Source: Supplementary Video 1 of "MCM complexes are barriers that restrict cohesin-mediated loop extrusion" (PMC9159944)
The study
The authors ask whether MCM, the replicative helicase complex loaded on DNA at replication origins, affects how cohesin moves along DNA and shapes genome folding. They use mouse zygotes, human HCT116 cells, simulations and, as here, purified proteins on single DNA molecules.

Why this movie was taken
It is the no-MCM control of the single-molecule assay; there are no cells. A 21 kb linear DNA carrying the yeast origin ARS1 (about 5.3 kb from one end) is tethered to a slide at both ends. Recombinant human cohesin (STAG1, SCC1-Halo with a Janelia Fluor dye) was loaded, followed by a high-salt wash, then TIRF imaging at 0.15 M NaCl with ATP, without free protein or buffer flow. Panels, left to right: DNA (blue, SYTOX Orange, stained after imaging), MCM channel (magenta, LD655 dye; no MCM on this DNA), cohesin (green), merge. About 6 frames per second; printed clock 0.00 to 215.28 s. No scale bar; the origin is not marked.

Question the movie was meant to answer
How does cohesin behave over time on origin-containing DNA when no MCM is present?

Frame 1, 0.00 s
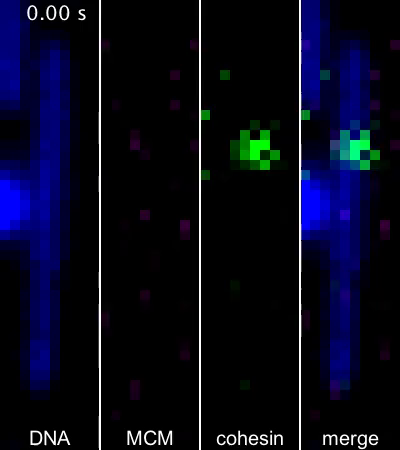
Cohesin is a ring-shaped ATPase: SMC1 and SMC3 are closed by SCC1, with STAG1 bound to SCC1. In cells it holds sister DNAs together and, helped by NIPBL, extrudes loops. In other single-molecule work, rings that have entrapped DNA can also slide passively, driven by thermal motion. Here the track is one 21 kb DNA held at both ends, so a sliding ring should stay threaded on it unless it opens or the DNA breaks. The high-salt wash strips weakly bound protein, so what remains is probably topologically loaded. With no flow to push it and no free protein to replace it, the experiment asks whether this cohesin moves, pauses or comes off when its path, including ARS1, carries no MCM.

At the start, cohesin sits as a single focus on the DNA, roughly a third of the way from one end. The focus is diffraction-limited, so it could be one complex or a few, and it is far larger than the ring itself. The MCM channel holds only scattered background specks, as expected for bare DNA. Because the DNA's orientation is unmarked, cohesin's distance from ARS1 is unknown. The DNA was stained afterwards, so its image is a fixed map of the track, and one frame cannot yet show whether cohesin is mobile.

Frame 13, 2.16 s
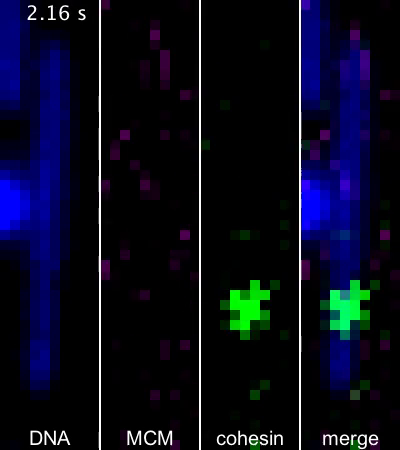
Cohesin is mobile, and it moves like a ring sliding passively along the DNA. For about the first second it only jitters around its starting position. It then shifts roughly a third of the DNA's length within about 0.4 s, doubles back part of the way, and advances again to about three quarters of the way along. If the DNA is evenly stretched, the net displacement is 9–10 kb in 2.16 s.

The reversal argues for thermal diffusion over a directional motor. The largest shift is also much faster than the 0.5–2 kb/s reported for loop extrusion in vitro [PMC12358912], which needs NIPBL, not among the listed components. The early quiet spell could be chance in a random walk or brief DNA contact.

The focus stays on the DNA throughout, which fits an entrapped ring better than detachment and rebinding. ARS1 should lie about a quarter of the way from one end, but with the orientation unknown, whether cohesin has crossed it remains unclear.

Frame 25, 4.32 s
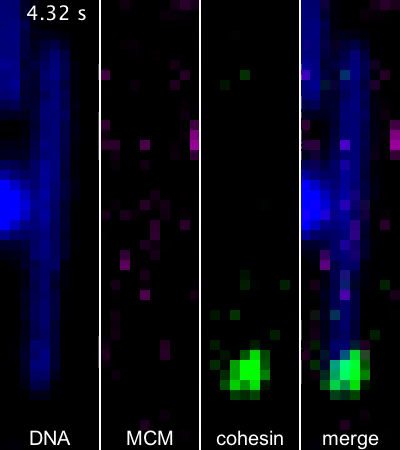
Cohesin keeps diffusing and has now reached one tethered end of the DNA. It first doubles back about 3 kb toward the middle, then regains that ground within about 0.4 s. After 3.24 s it drifts outward in small, same-direction shifts, covering roughly 3–4 kb in 1.1 s, assuming evenly stretched DNA. A short run like this is expected by chance in a random walk and does not require a motor. The fainter, ragged focus at some moments probably reflects movement during exposure plus noise, not the open ring, which is too small to resolve.

Cohesin has now sampled the DNA from about one third of the way along to this end. If ARS1 lies near this end, cohesin has crossed its approximate position in both directions without a visible stop; if it lies near the other end, cohesin has not yet reached it. The surface-anchored end should block an entrapped ring from sliding off. Cohesin has only just arrived, so whether it reflects, lingers or dissociates remains to be seen.

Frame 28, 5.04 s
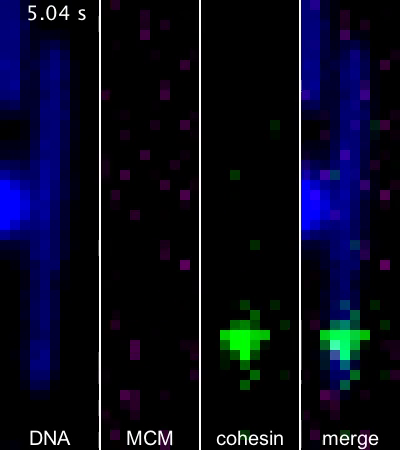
Cohesin has left the tethered end and is back on the DNA, so the end neither captured it nor let it slip off. By 4.68 s it has moved about 2 kb inward, assuming evenly stretched DNA. By 5.04 s it has shifted only a few hundred base pairs back outward, too little to separate from localisation noise. A quick excursion followed by near-standstill fits passive thermal sliding, with no need for a motor or a binding site where it slows.

The focus stays on the DNA and keeps roughly the same brightness, as expected if the ring remains closed around it and the anchored end acts as a reflecting barrier. One turn-back is weak evidence, though, because cohesin may have reversed by chance before touching the anchor.

It now lies about 3 kb from this end. If ARS1 is on this side, cohesin is still between the anchor and the origin, so this interval adds no new crossing.

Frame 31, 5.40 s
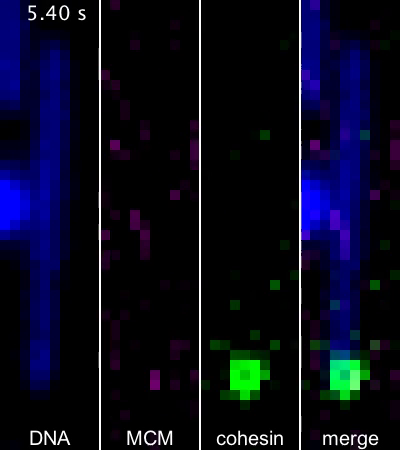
Cohesin slides back to the same DNA end it had just left, which is how a passively diffusing ring behaves: in one dimension, a random walker often revisits places it has recently been. It shifts about 2 kb outward in 0.36 s, assuming evenly stretched DNA, and now sits within about 1 kb of the tether. The near-standstill at 5.04 s was therefore brief and needs no binding site to explain it.

The signal remains a single focus of similar brightness, so the second approach to the anchor has not visibly released cohesin. This is consistent with an entrapped ring held in by the tether, although a weak attraction to the end could also bring it back; two visits cannot separate these. The focus is more compact, perhaps because cohesin moved less during this exposure. Its dim centre is pixel noise, not the ring's opening.

Cohesin stayed in this end region, so the interval shows no new crossing of ARS1's possible position.

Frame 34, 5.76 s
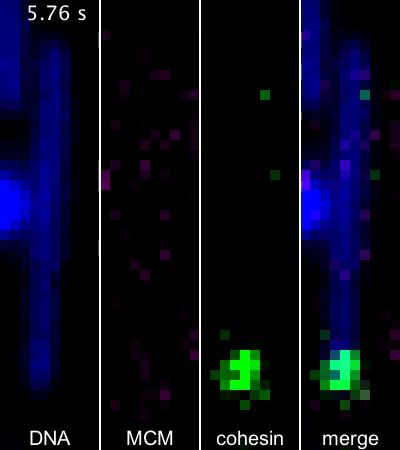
Cohesin stays beside the tethered end, with no resolvable net movement over this 0.36 s. Its focus lies perhaps a few hundred base pairs further inward, which is within localisation noise. This doesn't require cohesin to have bound the anchor. In a random walk, small net displacements are the most likely outcome of any short interval, even for a ring that moved about 2 kb in the previous one, and a barrier on one side restricts the outward steps. A brief contact with the anchor or nearby surface remains possible, and only a much longer stay would favour it.

The cohesin signal is somewhat dimmer and more ragged, probably from photon noise or sub-pixel motion during the exposure. A single frame is not evidence of bleaching or of a complex leaving. Cohesin is therefore still on the DNA, consistent with a closed ring held in by the tether, and it has made no new approach to either possible ARS1 position.

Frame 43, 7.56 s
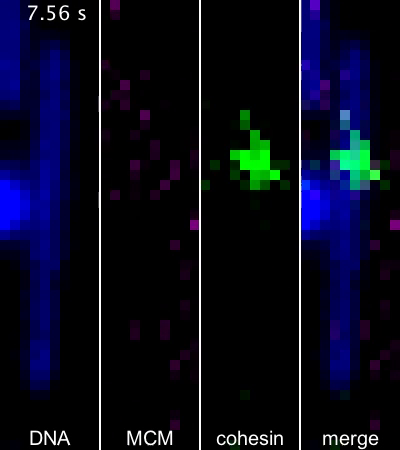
Cohesin leaves the anchored end and slides nearly the whole DNA, so the tether had not captured it. Assuming evenly stretched DNA, it covers 6–7 kb by 6.12 s, a further 2–3 kb by 6.48 s, then 8–9 kb by 6.84 s, when it lies within about 2 kb of the opposite end. It then turns back about 5 kb and rests roughly a third of the way along, near where it started.

The fastest shift averages over 20 kb/s, far above known loop-extrusion rates, and the reversal without flow again points to thermal sliding. The spread-out focus at 6.48 s and the elongated one now probably reflect movement during exposure.

This traverse settles an earlier uncertainty: cohesin has passed both possible ARS1 positions, so whichever way the DNA lies, it has crossed the origin. It also turned back over the second site with no lasting stop, suggesting that the origin sequence alone is no strong barrier. The single focus persists, consistent with a ring still closed around DNA.

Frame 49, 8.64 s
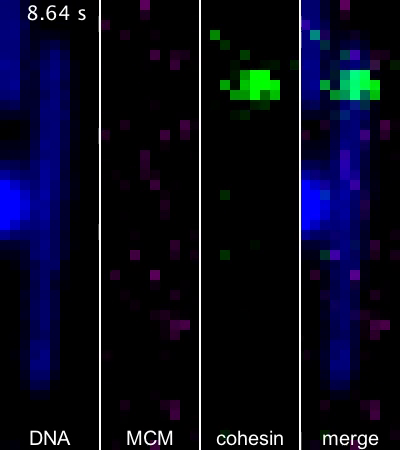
Cohesin slides on to the second tethered end and turns back there, so it has now approached both anchors and been held by neither. Assuming evenly stretched DNA, it shifts only about 1 kb outward by 7.92 s, then about 5 kb by 8.28 s, coming within roughly 1 kb of the end. By 8.64 s it has moved back 1.5–2 kb. Similar turn-backs at opposite ends fit an entrapped ring confined by two barriers better than an attractive site at one end, although a chance reversal before contact remains possible.

The outward run carries cohesin over ARS1's possible position on this side again. At 7.92 s it lay within about 1 kb of that site, yet it passed within the next 0.36 s, so any contact there was brief. Mixed short and long steps are expected from diffusion on uniform DNA. The single focus persists, with no visible loss of cohesin.

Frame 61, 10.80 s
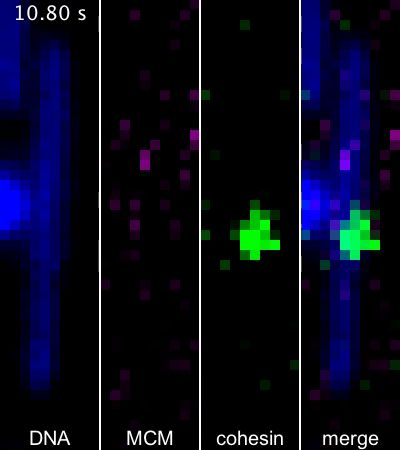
Cohesin returns to the second anchor, leaves again and slides to the middle of the DNA. Assuming evenly stretched DNA, it drifts to within about 1 kb of the end by 9.36 s, then moves inward to roughly 5–6 kb from it by 10.08 s and 11–12 kb by 10.44 s. It has now revisited both ends and left each, as expected of an entrapped ring diffusing between two barriers.

At 9.72 s its signal is dim and spread over about 4 kb, but a compact, bright focus returns by 10.08 s. Bleaching or release is therefore unlikely; cohesin probably moved quickly during that exposure, though two complexes briefly separating cannot be excluded.

At 10.08 s cohesin lies over this side's possible ARS1 position, and 0.36 s later it is about 6 kb beyond, again showing no lasting stop. From 10.44 to 10.80 s it makes no resolvable net movement at mid-DNA. Because such quiet spells also occur far from either anchor, the earlier one beside the first end needs no anchor binding.

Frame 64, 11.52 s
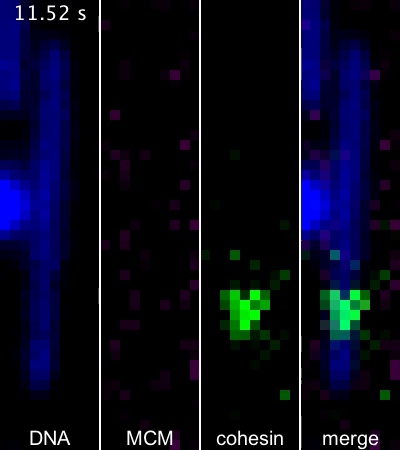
Cohesin's quiet spell at mid-DNA ends with a fast slide back toward the first anchored end, followed by a partial return. Assuming evenly stretched DNA, it moves about 7 kb outward by 11.16 s, to within 2–3 kb of the anchor, then comes back about 2.5 kb by 11.52 s. The mid-DNA standstill was therefore transient. This time cohesin is seen turning back short of the end, so a reversal may need no barrier, as expected of thermal sliding, although a brief touch between sampled moments cannot be excluded.

The outward slide crosses this side's possible ARS1 position, and the return brings cohesin back to within about 0.5 kb of it. That is too close to separate from the site, and a single moment cannot tell passage from a pause there.

The focus is compact and bright at 11.16 s, then dimmer and ragged, probably from motion during exposure. Cohesin remains on the DNA, consistent with a closed ring.

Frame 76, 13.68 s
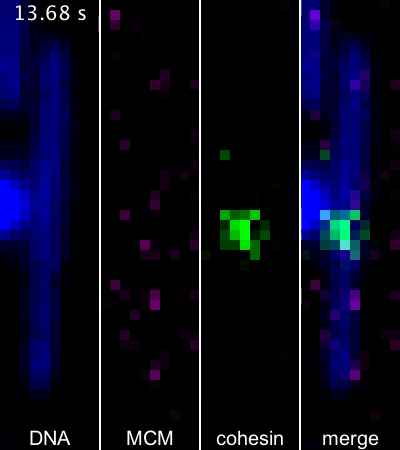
Cohesin wanders back and forth over ARS1's possible position on this side, then slides on to almost the middle of the DNA, so any hold there is weak. Assuming evenly stretched DNA, it lies almost on the site at 11.88 s, moves to 6–7 kb from the first anchor by 12.24 s, and drops back to about 3 kb by 12.60 s, crossing the site outward in a single 0.36 s step. It is over the site again at 12.96 s and reaches 9.5–10 kb by 13.32 s, where it stays until 13.68 s.

This bears on the question left at 11.52 s: cohesin was not stopped at that site, because it passed on each side of it within about a second. Such loitering and return are common in a one-dimensional random walk. A brief contact with the origin cannot be excluded, and ARS1 may lie on the other side.

The focus is stretched along the DNA at 12.96 s and compact again by 13.68 s, probably reflecting sliding during exposure. Cohesin remains on the DNA, consistent with a closed ring.

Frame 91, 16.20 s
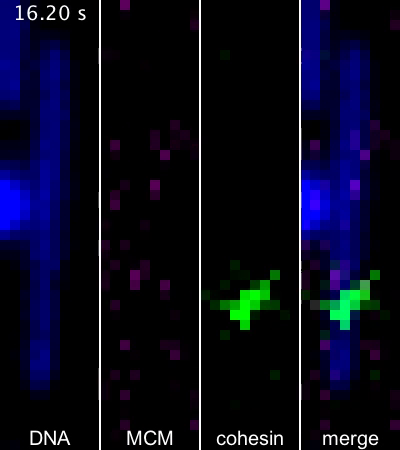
Cohesin slides toward the second anchor, reverses on open DNA and returns most of the way toward the first, as expected of thermal diffusion. Assuming evenly stretched DNA, it moves only 1–1.5 kb by 14.40 s, then about 2 kb more by 14.76 s, and barely shifts by 15.12 s, about 7–7.5 kb from the second anchor. It then travels roughly 5 kb back by 15.84 s and another 3 kb by 16.20 s.

The sampled turning point lies about 2 kb short of that side's possible ARS1 position and well away from the anchor. This strengthens the view that neither is needed for a reversal, though a quick excursion between 15.12 and 15.84 s could be missed.

Cohesin now lies over the first side's possible ARS1 position again. One moment cannot tell passage from a pause, and repeated visits are common in a random walk. Its signal is dim and stretched at 14.04 s, probably from motion during exposure, but compact by 14.40 s, so cohesin has not visibly been lost.

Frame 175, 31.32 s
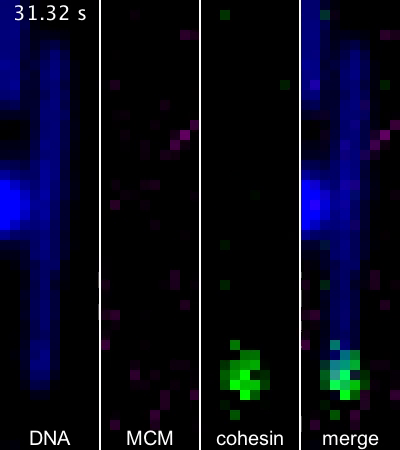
Cohesin roams almost the whole DNA again, but its fluorescence drops abruptly on the way, showing that the focus carried more than one dye. Between 16.92 and 17.28 s, while it lies 2–3 kb from the first anchor, the signal falls by about a third within one time step and then holds at the lower level. Each SCC1 carries one Halo tag, so the simplest reading is that one of several labelled complexes bleached or came off. Bleaching is more likely, because no second focus is seen leaving; a dye entering a dim state would look similar.

The remaining cohesin keeps diffusing. Assuming evenly stretched DNA, it crosses mid-DNA by 18.72 s, ranges over the second anchor's half from about 20 to 28 s, coming within 1 kb of that anchor at 23.40 and 26.64 s, then runs 14 kb back between 27.36 and 29.16 s and ends within 1 kb of the first anchor.

On the way it crosses the first side's possible ARS1 position about three times and the second side's about six, so the bare origin is not a lasting barrier. At 28.80 s its signal is spread over about 5 kb but later compact, which fits fast sliding during exposure.

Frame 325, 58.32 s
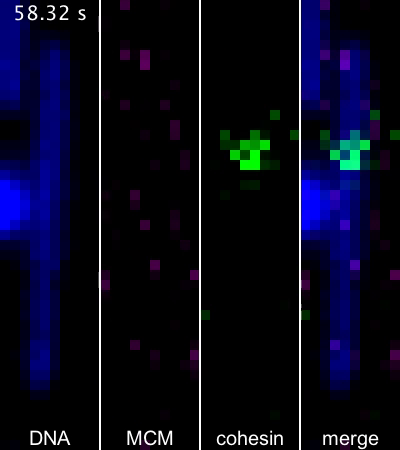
Cohesin is still mobile after almost a minute, and spends this half-minute mostly on the first anchor's half of the DNA. Assuming evenly stretched DNA, it comes within about 1 kb of that anchor several times (near 32.4, 43.6, 50 and 51.8 s) and leaves again within about a second each time, ranging out to 12–14 kb near 37, 47 and 58 s. An anchor that merely reflects a threaded ring would produce just this.

Cohesin crosses the first side's possible ARS1 position about eleven times and does not reach the other candidate, which lies 1–1.5 kb beyond its furthest point. If ARS1 is on the first side, cohesin slides over it freely.

Its typical shift per 0.36 s is now about 2.4 kb, against about 3.2 kb over the first half-minute. A random walk with constant mobility should not vary that much, so cohesin has probably become somewhat less mobile, through a change in its grip on DNA or in the DNA's tension.

The signal holds at about two thirds of its starting level, with no further step. Stable retention is plausible because WAPL, which promotes cohesin release in cells, is not among the listed components.

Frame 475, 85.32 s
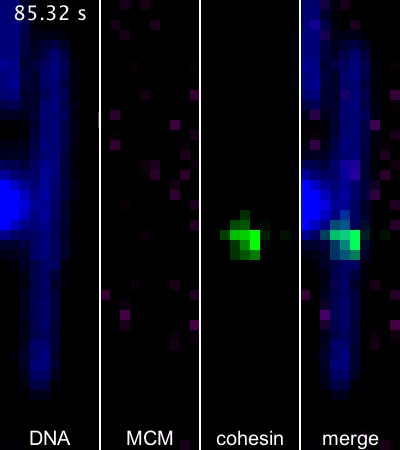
Cohesin keeps wandering along the bare DNA without being held, and again covers it from end to end. Assuming evenly stretched DNA, it slides from 14 kb to 5–5.5 kb from the first anchor by 60.48 s, then returns to within 2 kb of the second anchor by 63.72 s. It makes another trip to mid-DNA near 69 s and comes back. After about 8 s on the second anchor's side, it runs from there to the first anchor between 79.20 and 81.36 s, touches that end region twice by 82.08 s, and lies 9 kb away by 85.32 s.

Much of the interval is spent around the second side's possible ARS1 position, but cohesin is not parked there: it crosses the site about fourteen times and never stays within 1 kb of it for much more than a second. A random walker confined to one part of the track would do the same. It also crosses the first side's candidate out and back near 81 s, so neither site stops it.

At 62.64 s its signal is spread over about 4 kb, but it is compact again later, which fits sliding during exposure. The total signal holds steady through the interval.

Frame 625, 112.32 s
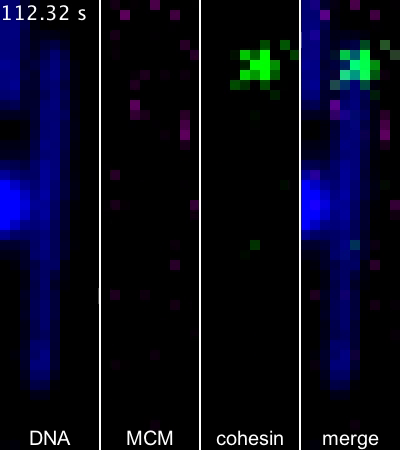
Cohesin settles beside the second anchor for about 9 s, its longest stay at any place so far, then returns to free diffusion. Assuming evenly stretched DNA, it arrives from mid-DNA at 89.64 s and remains within 3 kb of the anchor until 98.64 s, hovering about 1.3 kb from the end. A ring diffusing as freely as in the rest of the record would rarely linger this long at an end, in about 2% of such recordings or fewer, so a weak hold is likely: contact with the anchor or nearby surface, or a stretch of DNA where sliding is slower. Cohesin is not frozen, since its position still wanders by about 0.7 kb, more than localisation noise, and the hold is reversible.

It leaves abruptly, covering nearly 10 kb by 100.08 s. It is within 2 kb of the first anchor at 106.56 s and is back within 1.5 kb of the second by 112.32 s.

The hold lies about 4 kb beyond the second side's possible ARS1 position, so it is not origin binding. Cohesin crosses that site about five times and the first side's twice, so neither blocks it. The signal stays at about two thirds of its starting level during the stay, drifting slightly lower later.

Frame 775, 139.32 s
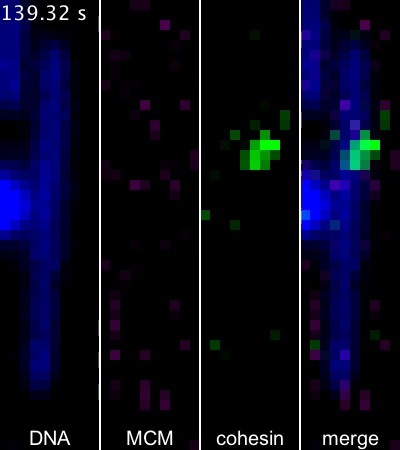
Cohesin makes another full round trip along the bare DNA, still behaving like a closed ring driven by thermal motion. Assuming evenly stretched DNA, it ranges over the second anchor's half until about 121 s, coming within 1 kb of that anchor near 119 s, then reaches 2.5–3 kb from the first anchor at 126.36 s. By 130.32 s it is back beside the second anchor, where it stays within 3 kb until 133.20 s. Chance readily explains a stay of that length.

Cohesin crosses the second side's possible ARS1 position about eleven times and the first side's twice. It lies about 6–6.5 kb from the second anchor at both 134.64 and 139.32 s, but this is no hold: in between it approaches to within 4 kb of that anchor and then moves out beyond 9 kb. Cohesin returns to the same place because diffusion can redistribute it over this DNA within a few seconds.

The signal flickers but averages about 60% of its starting level, with no new abrupt step, so the cohesin still labelled has remained on the DNA after 139 s.

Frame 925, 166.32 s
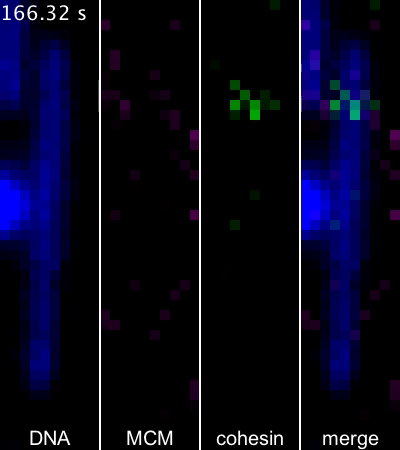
Cohesin completes another round trip, and its fluorescence falls abruptly a second time, so it is now carried by fewer dyes. Between 145.44 and 145.80 s, as it slides through mid-DNA, the signal drops by more than half. It stays very low until about 152 s, then partly recovers to roughly 40% of its starting level. With the earlier step, this fits a focus that held two or probably three labelled complexes and has lost dyes one at a time, mostly by bleaching. The partial recovery suggests that a dye's dim state also contributed. No second focus is seen departing.

Motion continues through the drop. Assuming evenly stretched DNA, cohesin reaches the first anchor at 142.92 s, is back at 16–16.5 kb by 145.08 s, and then stays within 3 kb of the first anchor from 149.04 to 153.36 s. A stay of that length is common for a confined random walker. It crosses to the other half by 156.24 s and is within 1 kb of the second anchor at 162.00 s.

Cohesin crosses the first side's possible ARS1 position about four times and the second side's about three, without lasting arrest. Because the complexes still move as one, they are probably held together rather than diffusing as separate rings.

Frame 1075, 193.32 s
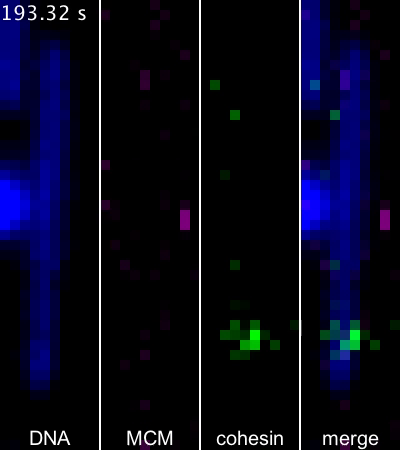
Cohesin makes another end-to-end excursion on the bare DNA, then spends several seconds near the first anchor. Assuming evenly stretched DNA, it stays within about 5 kb of the second anchor until about 170 s, moves to mid-DNA near 173–175 s, and is back within 1 kb of that anchor at 175.32 s. It then crosses the whole molecule by 178.92 s. From 178.20 to 187.56 s it stays within 5.5 kb of the first anchor, touching the end region at about 179 and 185.4 s, before returning to mid-DNA by 188.64 s. It is 3 kb from the first anchor at 193.32 s.

Cohesin crosses the first side's possible ARS1 position about three times and the second side's about five, so the unloaded origin is no lasting barrier whichever way the DNA lies. During the stay near the first anchor it keeps shifting by a kilobase or more, so it is not fixed to the anchor, although it moves less than usual there.

Its mobility remains below that of the first half-minute. The signal averages about 40% of its starting level; single brighter moments, as at 193.32 s, do not restore the earlier level, so the dye loss has lasted. What remains labelled is still on the DNA.

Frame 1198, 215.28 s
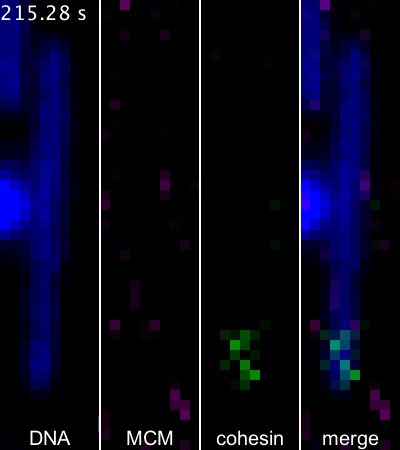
Cohesin is still sliding on the bare DNA when the recording ends, so it has stayed mobile and DNA-bound for over 215 s. Assuming evenly stretched DNA, it moves from 3 kb to 12 kb from the first anchor by 198.00 s, then back to less than 2 kb by 200.52 s. It goes out to 8 kb at 202.68 s, comes within 1 kb of the anchor at 205.20 and 206.64 s, returns to 8 kb at 210.24 s, and lies about 2 kb from the anchor at the end.

Cohesin crosses the first side's possible ARS1 position about eight times here and does not reach the other candidate. Its similar positions at 204.48 and 211.68 s are not a stop, because it travels both to the anchor and past the site between them.

The signal stays at about 40% of its starting level, brightening briefly at 211.68 s, and the final focus is dim and spread over 3–4 kb, probably from sliding during exposure. Some labelled cohesin certainly remains, but unlabelled or bleached partners cannot be counted.

In this molecule, origin DNA without MCM is no lasting barrier to cohesin. Whether loaded MCM obstructs it requires the matching MCM-containing experiment.

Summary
Cohesin behaves as closed rings threaded on DNA and driven along it by thermal motion. High salt should have removed weakly bound protein, and no flow, listed NIPBL or free cohesin was there to push, power or replace it. One focus starts about a third of the way along (0.00 s), slides 9–10 kb net by 2.16 s, assuming evenly stretched DNA, and sweeps almost the whole molecule between 5.76 and 6.84 s. Its mean squared displacement grows in proportion to time for about a second, giving a diffusion coefficient of about 8 kb²/s, then levels off as expected between two reflecting ends. It turns back at both anchors and on open DNA (15.12–16.20 s). Cohesin is still moving on the DNA at 215.28 s. Its brightness falls by a third at 17.28 s and again sharply at 145.80 s, so the focus held more than one dye. Diffusive sliding of human cohesin, independent of added ATP, is known from other work [PMC5167347].

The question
For this molecule the movie answers clearly: without MCM, cohesin stays bound and diffuses along nearly the whole DNA. The origin's orientation is unmarked, but cohesin crosses one possible ARS1 position about 40 times and the other almost 50, never staying within 1 kb of either for much more than a second, no longer than elsewhere. Bare ARS1 is therefore no lasting barrier; pauses shorter than 0.36 s cannot be excluded. In the matching movie with MCM (Supplementary Video 2), cohesin stays on one side of the MCM signal throughout, which shows what a barrier looks like here. As a general claim the answer is partial: each movie shows one DNA.

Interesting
1. The brightness steps suggest two or three labelled cohesins, yet they travel as one focus. Independent rings this mobile should soon separate, so the complexes are probably linked, as a dimer or small cluster. Confidence is moderate, because dye dim states could mimic steps. Two-colour cohesin and bleaching-step counts on many DNAs would test it.

2. Cohesin stays within 3 kb of the second anchor for about 9 s (89.64–98.64 s). Simulated free diffusion gives a stay this long in about 2% of recordings or fewer, so weak contact with the anchor or surface, or locally slower sliding, is likely (moderate confidence). Many oriented DNAs with other anchors, surfaces or flipped sequence would separate these.

3. Cohesin's mean squared shift per 0.36 s is about twice as large in the first 29 s as later. It might have switched to a tighter grip, perhaps with its ATPase state, or DNA tension may have changed. Confidence is low for the cause. Tracking many molecules with ATP, without ATP and with hydrolysis mutants, at set tensions, would test it.

